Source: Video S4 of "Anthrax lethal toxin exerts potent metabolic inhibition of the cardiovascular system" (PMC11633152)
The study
The authors isolate primary cardiomyocytes, which beat spontaneously in culture, from newborn mice (1 to 3 days old), and primary endothelial cells from mouse lungs. They treat them with anthrax lethal toxin (LT: protective antigen plus lethal factor, a protease that cleaves MAP kinase kinases) and test what it does to the cells.

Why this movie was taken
It is one of three recordings of LT-treated cardiomyocytes (Videos S4 to S6), paired with three of untreated cells (S1 to S3). Cells had LT (each component 1 µg/mL) for 24 h before or at filming. The image is grey; no fluorescent marker is mentioned. It is a single field, apparently a tablet screen recording of a microscope app (label "ECHO Pro"). The round white button, status icons, grey dot and the control panel over the last frame are screen interface, not sample. No scale bar or clock; frame interval not stated. About 401 of 1257 frames are distinct, so many repeat.

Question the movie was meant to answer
Do the cardiomyocytes contract after 24 h with LT, and if so, with what rhythm and frequency?

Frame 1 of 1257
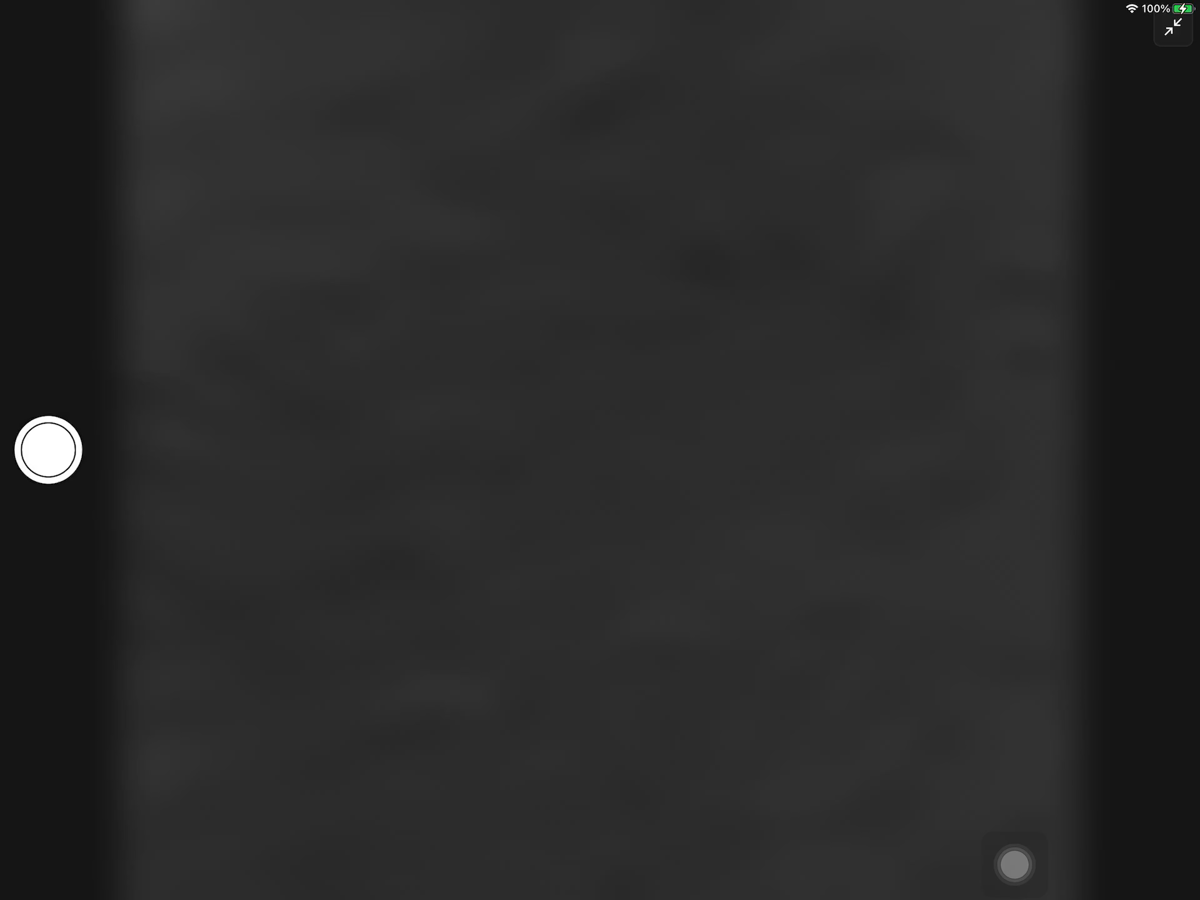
The system is a culture of newborn mouse cardiomyocytes, cells that still beat without any nerve input. In such cells, spontaneous depolarisation of the membrane opens L-type calcium channels. The calcium that enters releases more from the sarcoplasmic reticulum, the myofibrils shorten, and pumping calcium back lets them relax. Gap junctions carry the excitation from cell to cell, so connected neighbours usually twitch together, pulling passively on any non-muscle cells between them.

Lethal toxin enters when protective antigen binds its receptors and delivers lethal factor to the cytosol, where it cleaves MAP kinase kinases and so shuts down ERK, p38 and JNK signalling. These pathways support survival, gene expression and stress responses rather than triggering each beat, so any loss of beating would probably develop over hours. The recording asks whether pacemaking, calcium cycling, the contractile machinery and coupling still work together after 24 h of toxin.

The state of the cells cannot yet be read: the picture is so blurred, probably by the app's display starting up, that only vague, slanted patches show, without cell borders, nuclei or myofibrils. Neither survival nor beating can be judged, and a single frame could not show rhythm anyway; that needs repeated shortening and relaxation in later frames.

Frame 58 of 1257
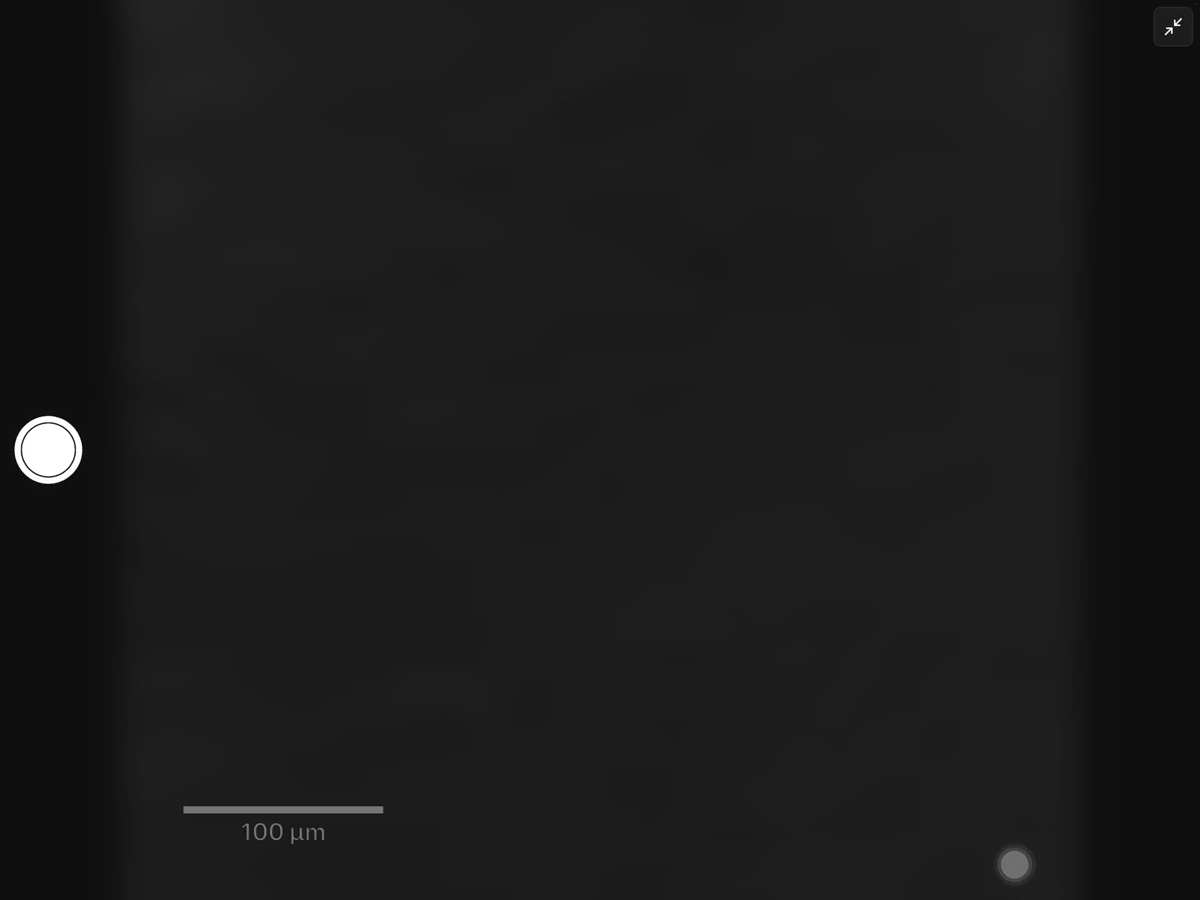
The cardiomyocytes show no readable contraction over this interval, but this is not evidence that the toxin has stopped them. The vague patches keep their places until the whole field dims together as a scale bar fades in, which fits the app changing its display rather than cells shortening, rounding up or dying.

The bar does give a sense of what to look for. If it applies to the live view, the field is a little under half a millimetre wide, enough for a sheet of many cells, since newborn mouse cardiomyocytes in culture are typically a few tens of micrometres across. A twitch usually moves a cell edge by only a few micrometres, which this blur would hide. Pacemaking, calcium release and coupling therefore remain untested until the cells come into view.

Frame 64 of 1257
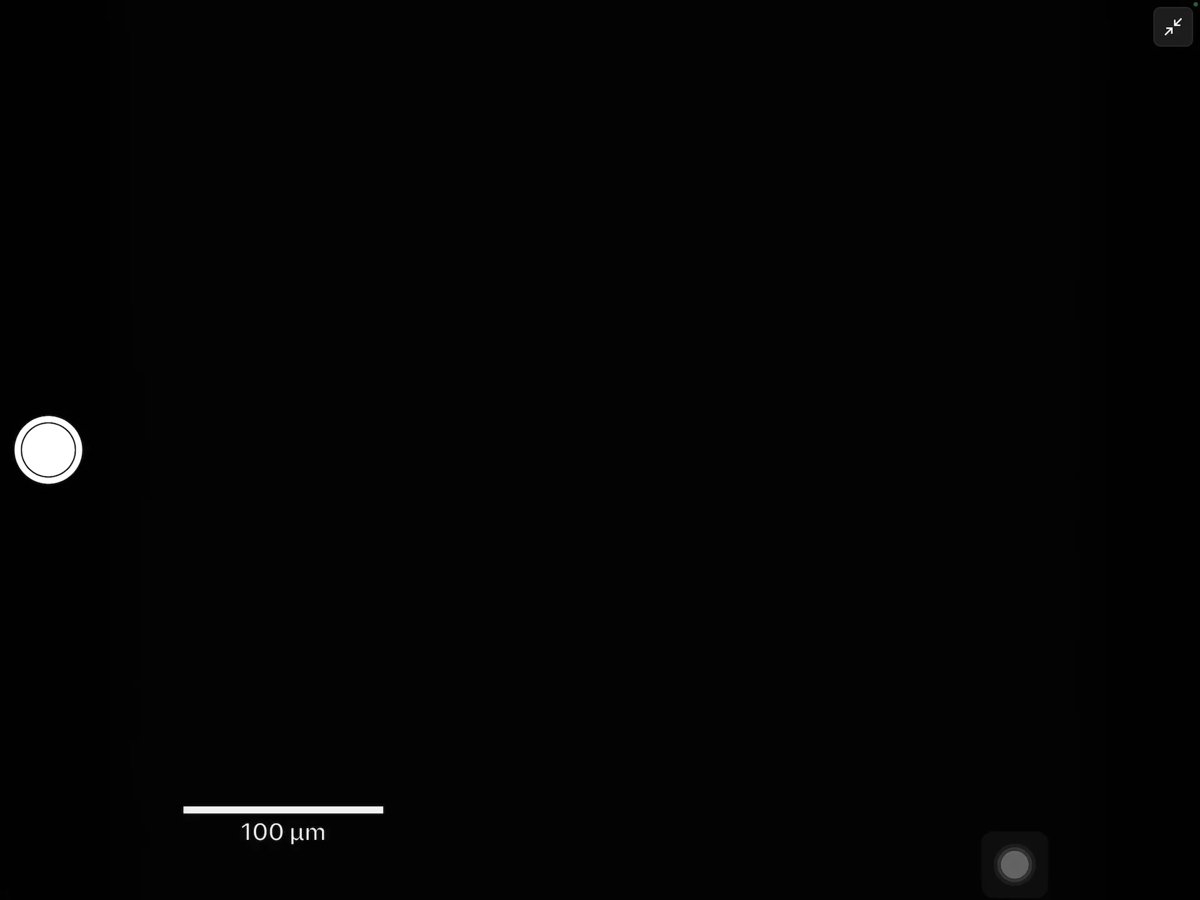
The cardiomyocytes are out of view at this point, so nothing about their beating or survival can be read. The last blurred traces of the field fade evenly to black within a few frames while the scale bar reaches full brightness, which marks a display transition in the app. Toxin damage would not look like this: dying cells round up, bleb or detach one by one over minutes to hours, and even dead cells still scatter and refract light.

The cells presumably carry on in whatever state 24 h of toxin has left them, beating or quiescent. Any beats during this gap go unrecorded, so it should be left out of a rhythm or frequency count and not scored as a pause. The count can start only once cell edges are visible.

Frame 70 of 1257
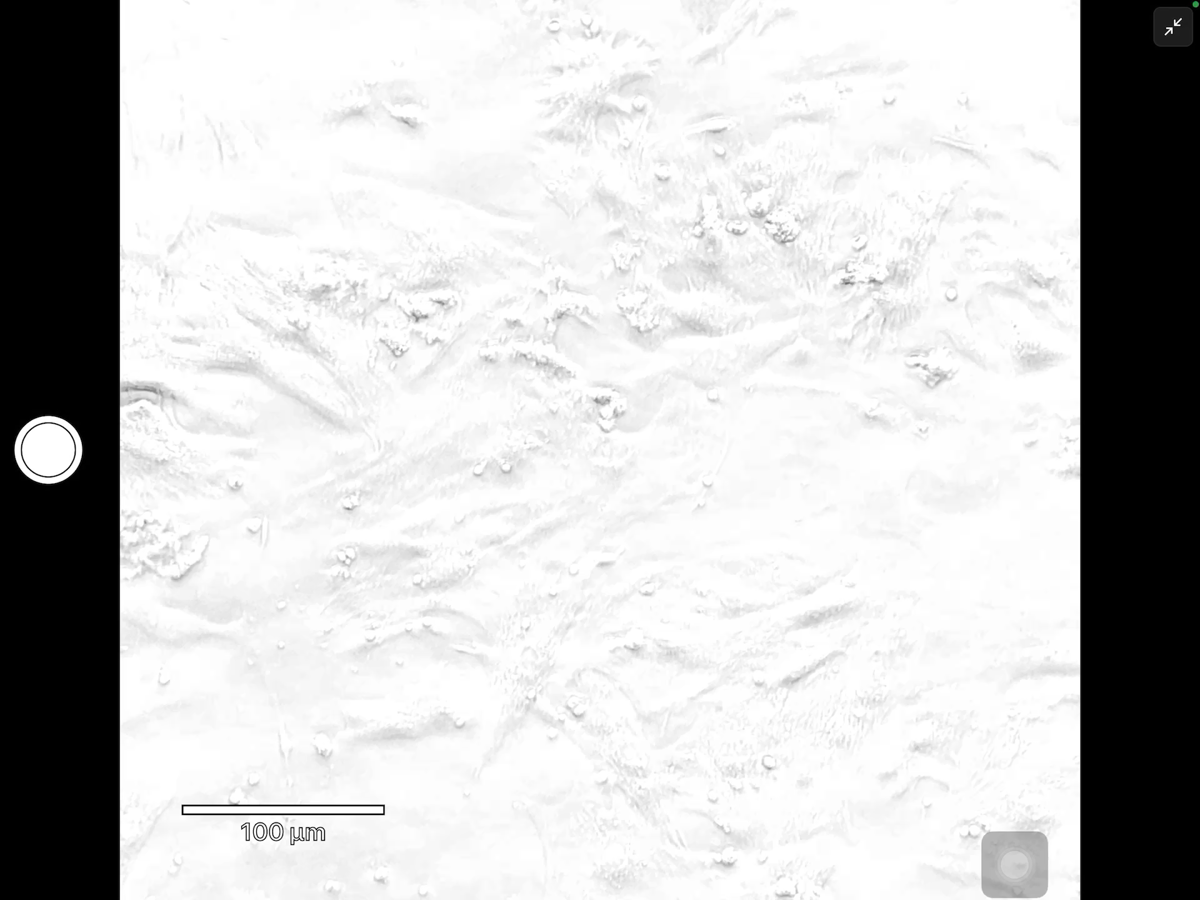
After 24 h of toxin, much of the culture is still a spread, attached sheet. Elongated, ridged cells run side by side and overlap across most of the field, so adhesion and the cytoskeleton that keeps cells flat have not collapsed wholesale. Without a label, the cardiomyocytes cannot be told from the fibroblasts that commonly accompany them in heart isolations. The fine parallel texture in some areas could be fibre bundles or surface folds, and does not prove sarcomeres.

Coarse, granular clumps and round bodies about 5 µm across lie on the sheet. They are probably dead cells and their fragments, perhaps with some leftover red blood cells. Toxin could have produced some of them, but tissue digestion also kills cells, so only the untreated cultures can separate these causes.

Cells and clumps keep their positions as the picture jumps from dark to overexposed, an exposure change that would mask small twitches. No beat is visible yet, and this brief interval cannot establish quiescence.

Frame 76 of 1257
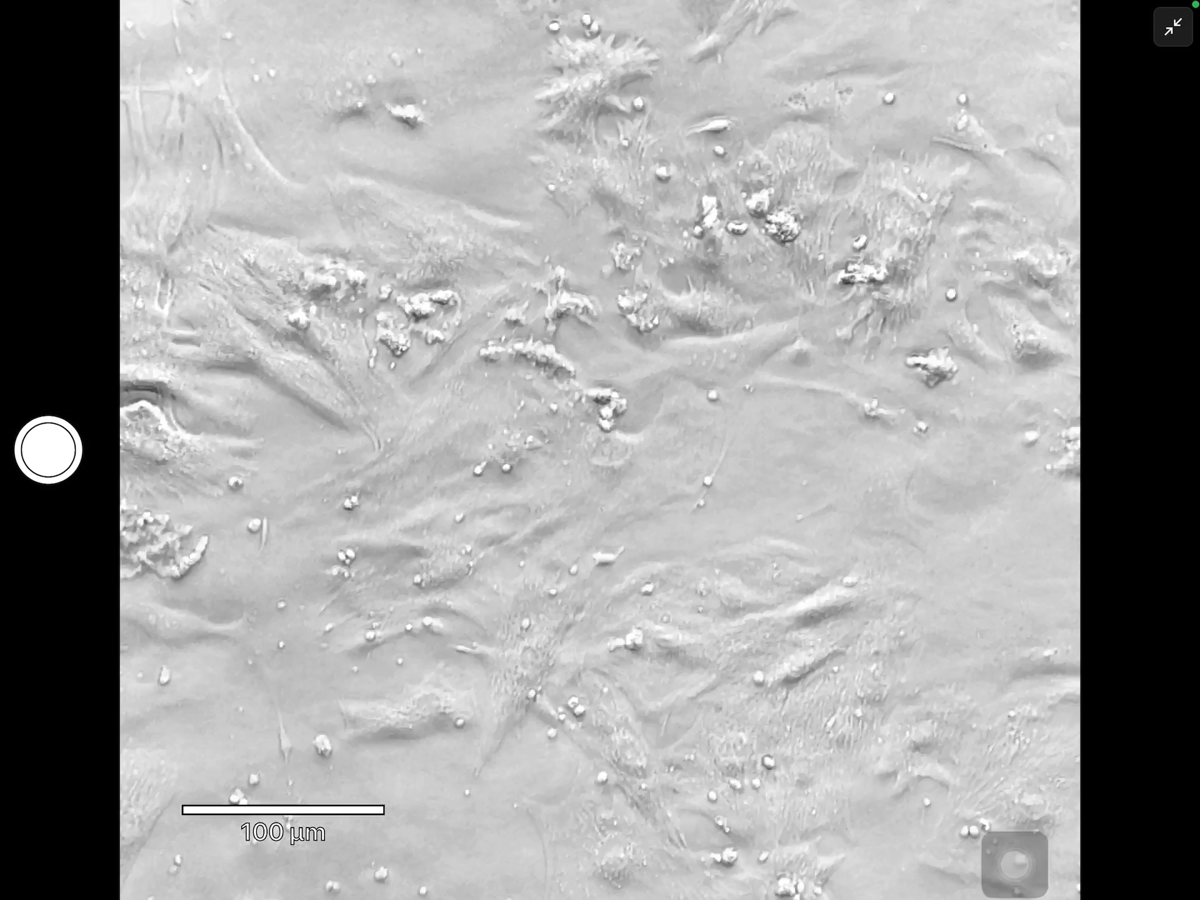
The cells make no visible twitch over this short stretch: clumps, ridges and cell edges all hold their places while the exposure settles. Six frames at an ordinary video rate would last only about a fifth of a second, and newborn mouse cardiomyocytes in culture often pause longer than that between beats, so this could simply be the relaxed phase. The cells are at last clear enough to serve as a resting reference.

The culture now looks patchier than I described at frame 70. Ridged, spread cells with feathered, finely streaked borders form groups, separated by smooth areas that are either very flat cells or bare substrate. Such gaps matter because excitation passes only where cells touch, so separate groups could beat at their own rates or not at all. Whether toxin opened the gaps or the plating was sparse cannot be told here. The refractile clumps stay put, so they could act as passive markers if muscle beneath them shortens.

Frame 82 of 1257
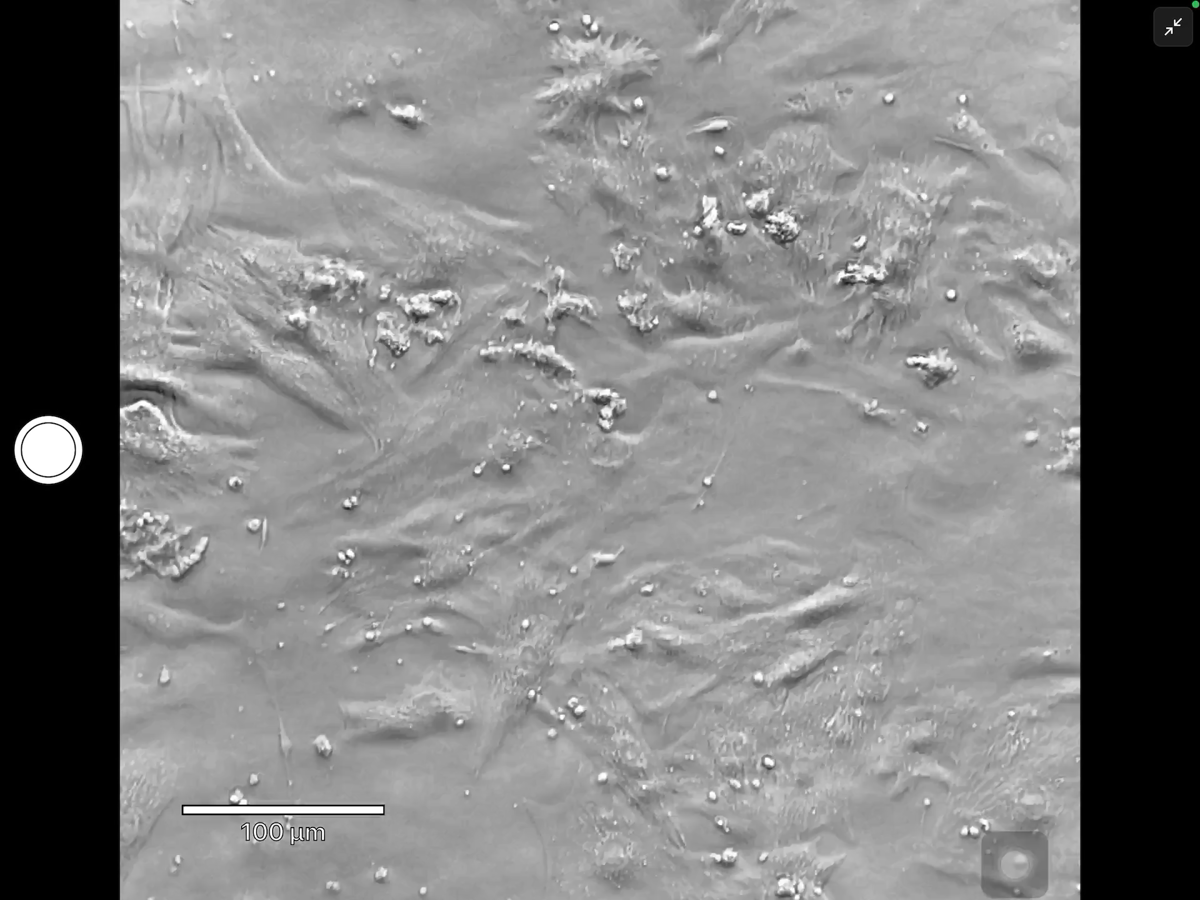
The cells remain mechanically quiet over this short stretch. Ridges, feathered borders and the clumps resting on them keep their positions and spacing while the camera's exposure settles, so the even darkening is not a cell response. Taken with the previous stretch, this still covers only a fraction of a second if the recording runs at an ordinary video rate. Relaxed muscle between beats and muscle silenced by toxin would look the same.

The better contrast helps with the smooth areas I described as either flat cells or bare substrate. The one beside the ridged groups contains faint curved contours and shallow folds, which favours very thin, spread cells over at least part of it, probably fibroblasts, though unlabelled images cannot confirm that. In other cardiac cultures, fibroblasts do not beat but can pass current weakly through gap junctions, so the muscle groups may be less electrically isolated than the apparent gaps suggested.

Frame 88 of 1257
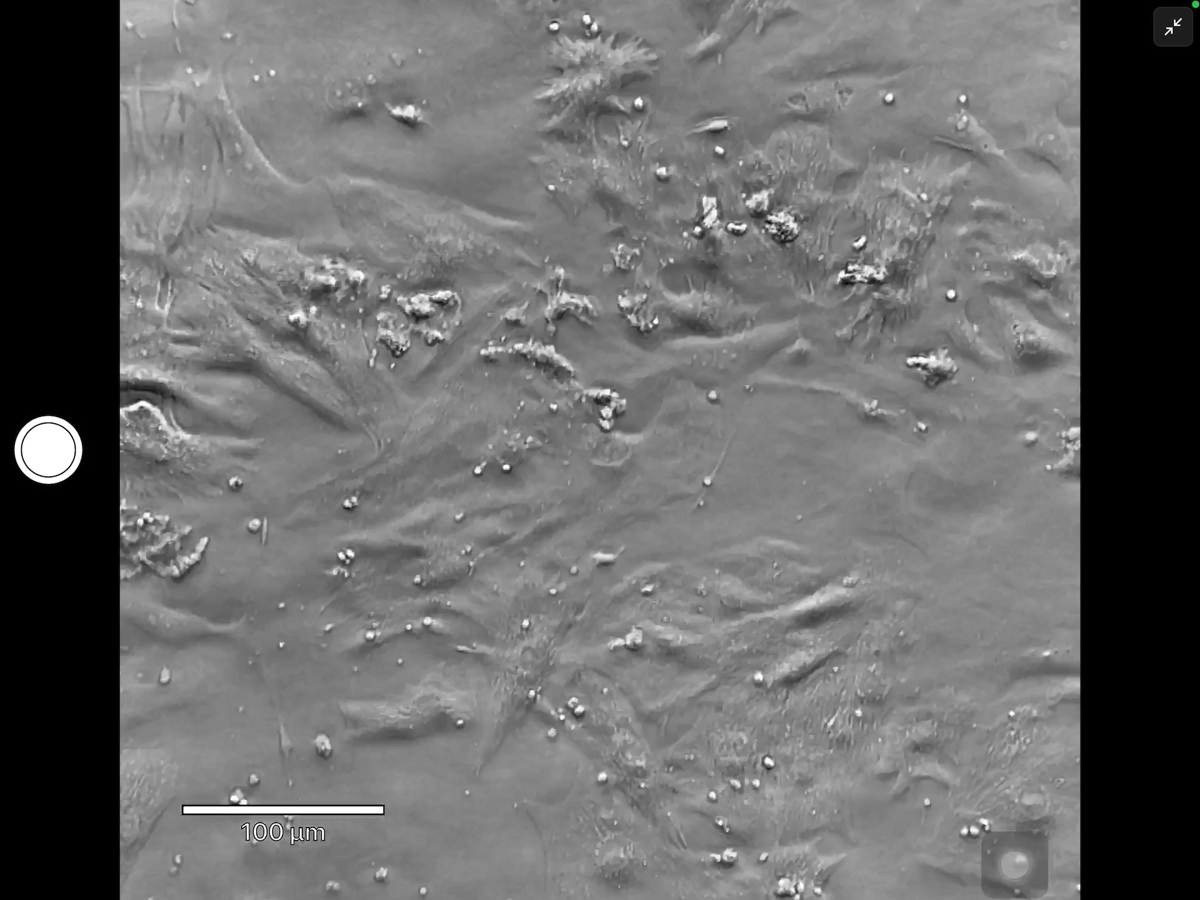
The cells still show no twitch. In the group of elongated, ridged cells with clumps lying on it, ridge tips, the fine processes beyond them and the clumps all keep their spacing while the picture darkens evenly, which is the camera settling. A beat would pull these points toward the shortening cell and then release them, and neither movement appears. Added to the preceding quiet stretches, this is still probably well under a second, so it fits a pause between beats as well as lost excitation or failed contraction.

The cells also show no progressive shortening or rounding, so nothing suggests a sustained contracture developing here, as calcium overload can cause in other cardiomyocytes. The faint curved contours in the smooth area beside the ridged groups persist as exposure changes, supporting the earlier reading that thin, spread cells cover part of it.

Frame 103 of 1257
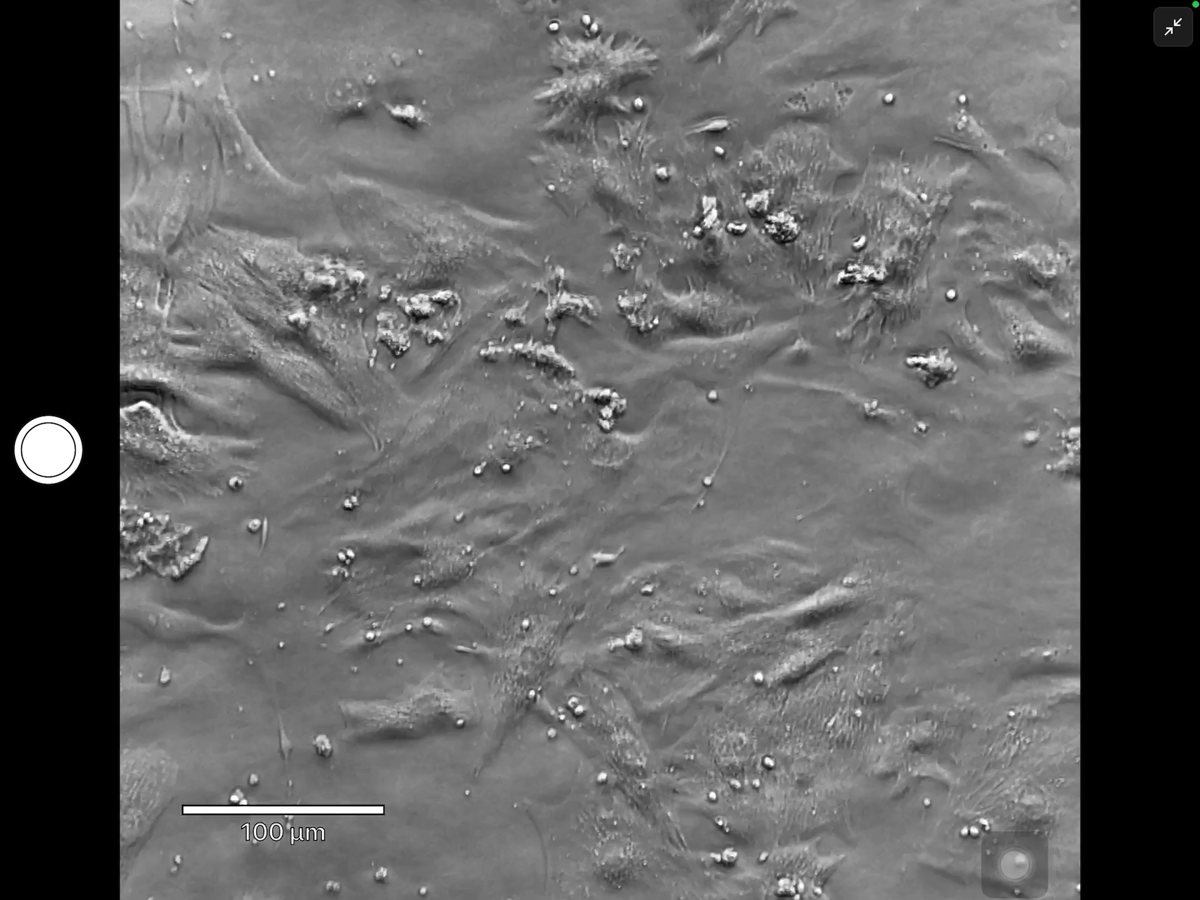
The sheet as a whole does not beat here, but one cell probably twitches on its own. Inside the spiky, feathered cell above the large clump, the ridged middle shifts by nearly a micrometre around frame 97 and is back by about frame 100, while its spiky tips and the round debris beside it hold still. A fast shift that reverses, with anchored ends, fits local calcium release pulling on myofibrils, without excitation reaching the neighbours. Changing exposure makes so small a movement uncertain.

Elsewhere the ridged groups and the flatter cells beside the large clump keep their spacing, with no pull-and-release. If playback is at an ordinary video rate, the clear view so far totals only about a second, so a pause between beats of the coupled muscle is still possible.

One flat, tapered cell below that clump contains faint rounded outlines, probably a nucleus, and looks attached and intact. A cell near the feathered groups has several dark pits that could be vacuoles or gaps in a thin cell; without untreated cells for comparison they cannot be attributed to the toxin.

